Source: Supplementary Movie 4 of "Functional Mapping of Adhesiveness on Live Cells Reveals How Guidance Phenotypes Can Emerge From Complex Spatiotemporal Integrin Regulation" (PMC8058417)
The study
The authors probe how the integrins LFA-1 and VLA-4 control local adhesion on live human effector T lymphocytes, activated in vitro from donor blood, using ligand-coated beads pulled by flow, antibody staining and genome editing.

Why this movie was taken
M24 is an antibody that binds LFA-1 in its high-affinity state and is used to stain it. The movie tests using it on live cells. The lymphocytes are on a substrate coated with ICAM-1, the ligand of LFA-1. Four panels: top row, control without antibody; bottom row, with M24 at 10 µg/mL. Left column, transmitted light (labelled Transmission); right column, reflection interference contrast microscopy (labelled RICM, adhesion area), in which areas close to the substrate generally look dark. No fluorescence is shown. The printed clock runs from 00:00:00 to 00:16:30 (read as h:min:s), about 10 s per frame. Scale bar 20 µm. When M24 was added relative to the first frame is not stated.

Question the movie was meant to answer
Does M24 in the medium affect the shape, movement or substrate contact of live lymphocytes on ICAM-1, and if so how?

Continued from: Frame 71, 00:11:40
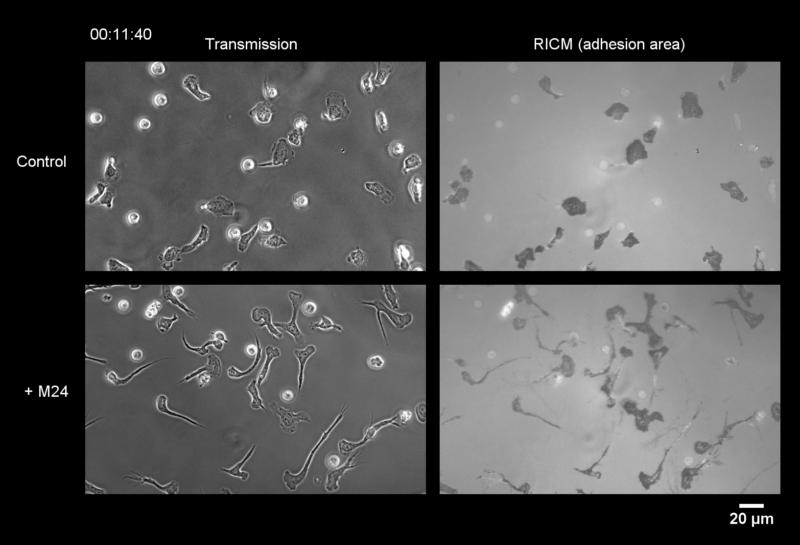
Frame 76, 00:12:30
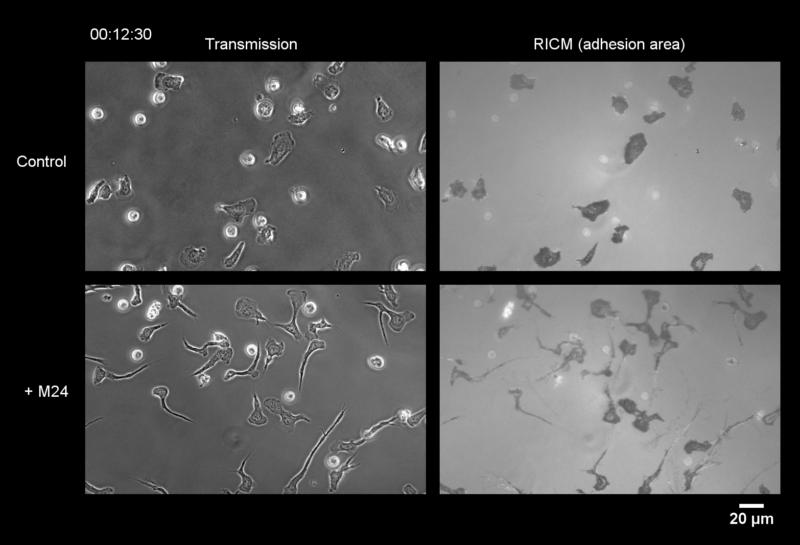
The control cells finish rear release, whereas M24-treated cells move on with threads still bound behind them. The large central control's tail draws in within about 20–30 s, leaving a compact footprint; the dark spot at its tip disappears at the start of the retraction, so loss of that last ICAM-1 contact probably freed the rear. The lower-left elongated control gathers up its broken strand and respreads over one broad contact within about 30 s. Release is not always clean: an upper-right control leaves a small body behind, probably a torn-off tail fragment.

With M24, the elongated form in the central cluster parts into two broad-fronted bodies, probably two cells, yet RICM still shows a thin dark thread between their footprints. The long lower-right-of-centre cell's tail tip holds. The left-hand curved cell slides by roughly 10 µm, but a fine dark line still reaches past its visible tail. Some apparent slippage may therefore leave adherent membrane behind, consistent with slow LFA-1 release.

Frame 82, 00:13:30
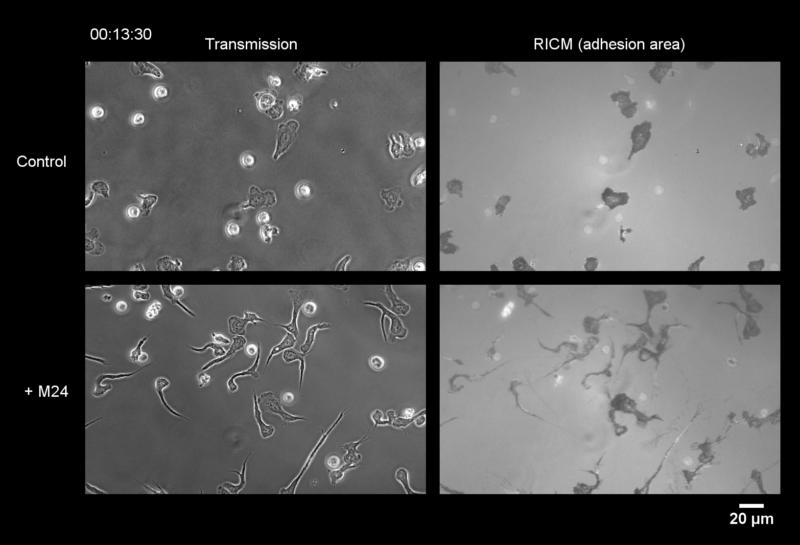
The M24-treated cells steer their fronts freely while their rears hold fixed points, so the fronts pivot rather than carry the whole cell away. The upper-central cell swings its lamella and dark footprint about 15 µm to its other side, yet its tail tip hardly shifts. In the central group, one cell pushes its front out by roughly 9 µm from a retained apex. The long lower cell keeps its tail tip in place over a thin dark contact although the middle of its shaft is bright in RICM, so that stretch has probably lifted and the hold is at the tip. Release still happens: a small left-hand cell shortens its tail and travels about 20 µm to a round neighbour, again consistent with slowed, uneven LFA-1 turnover.

The control cells keep unloading their rears. The lower-central one advances about 18 µm and loses the dark contact under its tail while the tail itself remains visible, so LFA-1 probably releases before the membrane is retracted. A small neighbour's footprint shrinks to thin patches. The large central control tapers again, so rear release is cyclical rather than permanent.

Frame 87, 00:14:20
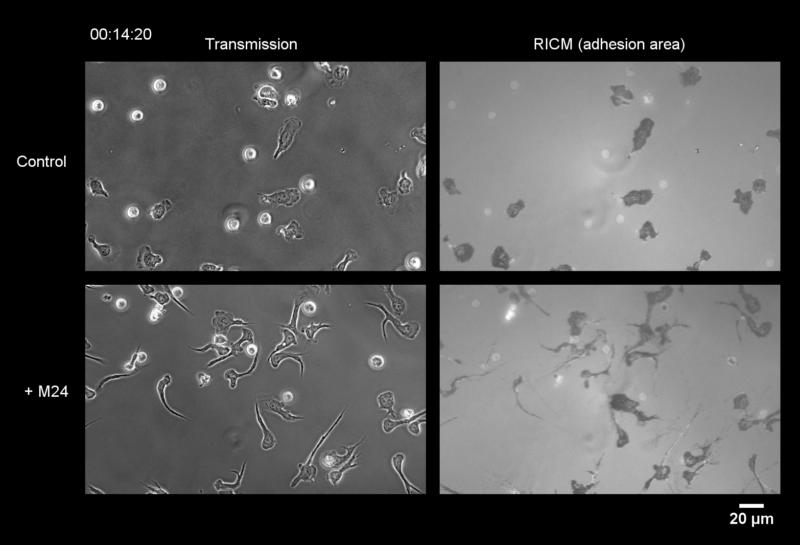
The control cells renew contact at the front while unloading the rear, whereas M24-treated cells build new fronts around held tails. The small lower control, reduced to thin RICM patches at 13:30, rebuilds a compact dark footprint within about 40 s and moves roughly 20 µm, so that loss was part of its cycle and not lasting detachment. In the tapered control near the top, the dark line under the tail fades to a spot at the tip while the tail stays visible. This supports LFA-1 releasing before the membrane retracts, although the tip itself has held for 50 s.

With M24, the long lower cell starts a second front. A new dark contact and a rounded lamella appear partway along its shaft, while its leading end shrinks toward a narrow point and its tail tip does not move. Protrusion can therefore restart behind the old front without freeing the rear. The lower-left cell of the central V advances its front about 10 µm, drawing its once broad body into a narrow strand. An upper-central cell withdraws one end while its opposite spiky arm holds. Contraction therefore still works in that cell, again pointing to slow local LFA-1 release.

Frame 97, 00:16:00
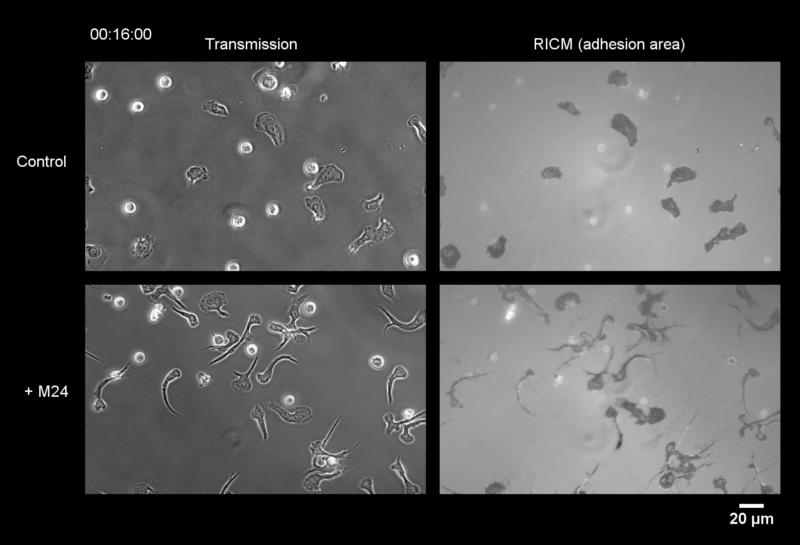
Control cells still let go of their rears, though not always quickly. The tapered cell near the top fans out its front within about 20 s while its tail tip holds for roughly 50 s more, then draws the tail in within about 20 s and crawls on as a compact body. Its tip anchor was therefore slow but temporary. A neighbour emerging beside a round cell carries its whole footprint about 45 µm, and the central control travels nearly as far with a short, RICM-bright rear, probably unattached.

With M24, a compact cell on the right sends its front about 25 µm while its rear stays near its starting point, drawing out a new, thin adherent tail. The lower-left cell of the central V reverses, as the slender cell did earlier: its lamella collapses, the formerly held apex broadens into a new front, and the old front becomes a tail ending in a dark contact. Held ends are thus not permanently rears, and M24 probably slows LFA-1 release wherever a front is abandoned, while protrusion and repolarisation continue.

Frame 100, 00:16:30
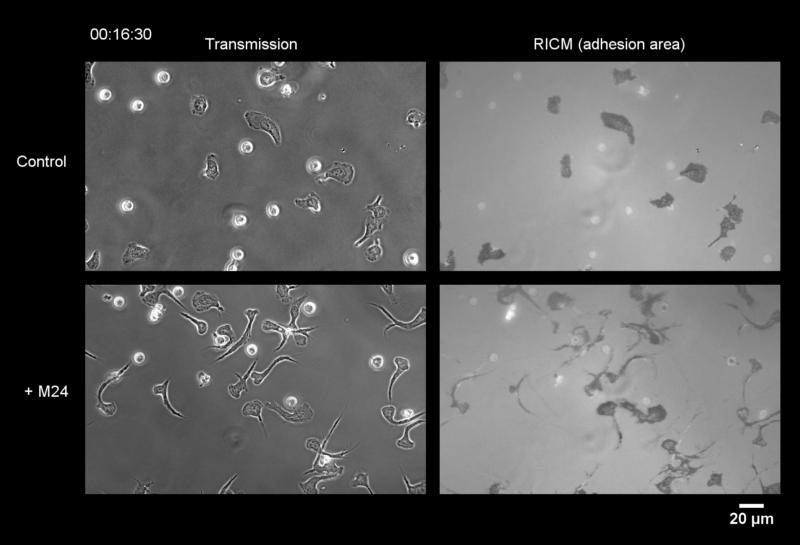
The control cells finish the movie still coupling advance to rear release. Two compact ones move about 14 µm in 30 s with their footprints. The right-edge cell gathers from an elongated form into a rounded one over a compact dark contact, and a cell peels out of the lower-right cluster cleanly. The neighbour it leaves keeps a thin dark tail.

With M24, the left-hand slender cell withdraws its front and spreads a new one to the side while its tail tip stays in place, so held rears outlast the fronts they serve. The fan-fronted cell in the centre broadens, and its dark rear patch thins to a thread that still reaches back. The upper-left tailed cell slides free of its neighbour, so release does occur.

Overall, M24 is not a neutral live stain here: it accompanies elongated, tethered crawling, probably by prolonging LFA-1–ICAM-1 bonds. Without an isotype antibody or a view before addition, that cause remains inferred.

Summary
Effector T lymphocytes crawl on ICAM-1 by extending an actin-driven front, binding beneath it through LFA-1, then releasing and retracting the rear. Control cells mostly repeat this cycle as compact bodies over compact footprints, some travelling 35–45 µm in 90 s. Their tails are often bright in RICM, probably lifted uropods, and usually temporary: one cleared at 10:00, another by 12:30 just after its last dark spot vanished, and a slower one held about two minutes before retracting by 16:00. Round control cells drifted together at 00:30 and around 09:50 while spread neighbours held.

M24-treated cells were already more elongated at 00:00. By 04:10 many had vigorous fronts pulling away from long, narrow rears, with fine dark RICM threads reaching farther back. At 09:40 and 11:40, fronts turned, fanned or withdrew while tail tips held. Some rears slid, and cells reversed polarity at about 06:40–07:00 and by 16:00, so adhesion was not locked. Tethered shapes persisted to 16:30. Slow LFA-1 release from ICAM-1 is the probable explanation.

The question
M24-treated cells differ from controls throughout: they are longer, leave dark contact along tails, tips and threads, and often pivot or stretch instead of carrying their whole body forward. Protrusion, spreading and repolarisation continue. Net movement is hampered: tracked footprints shifted about 17–18 µm in a minute in controls (median) but about 5–7 µm with M24. Frames 04:10, 09:40, 11:40 and 16:30 show this best; 00:00 shows the difference already present.

The change in shape, contact and net movement is clear here. Causation is less secure: there is one field per condition, no isotype antibody and no view before addition. A companion movie of the study helps: cells are compact before M24 staining rises, bright M24 signal then marks elongated rears, and after rinsing, motile cells without strong stain occupy the field. Prolonged LFA-1 bonds, antibody crosslinking or weak rear contraction remain possible; myosin inhibition also hinders uropod detachment (PMC4136924). M24 should not be assumed to be a neutral live stain.

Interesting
1. Some control rears look bright in RICM while still visible in transmission (00:00, 04:10, 09:40), sometimes held only by a dark spot at the tip, so adhesion along the tail seems to end before retraction. One M24-treated cell also had a bright shaft yet its tip held for minutes (13:30), so the last point may decide release. I am fairly confident about the sequence, less about mechanism. TIRF of labelled LFA-1 and a membrane dye would test whether bonds clear before the rear lifts.

2. Fine dark threads extend beyond the visible tails of M24-treated cells (04:10, 11:40). They are probably adherent membrane carrying LFA-1 away from the cell: in the companion movie an M24-stained streak stayed on the substrate after its cell left, and calpain-inhibited T cells shed LFA-1 trails (PMC2994845). The threads are clear; their composition here is inferred. Membrane labelling and electron microscopy could identify them.

3. M24-treated cells remodel fronts while rears hold, and abandoned fronts became tails when cells reversed (07:00, 16:00). Release may therefore depend on local force or bond age rather than a fixed rear identity. My confidence is high for the behaviour, low for the cause. Myosin reporters, traction measurements, and M24 Fab against intact M24 and isotype would separate contraction, crosslinking and bond stabilisation.

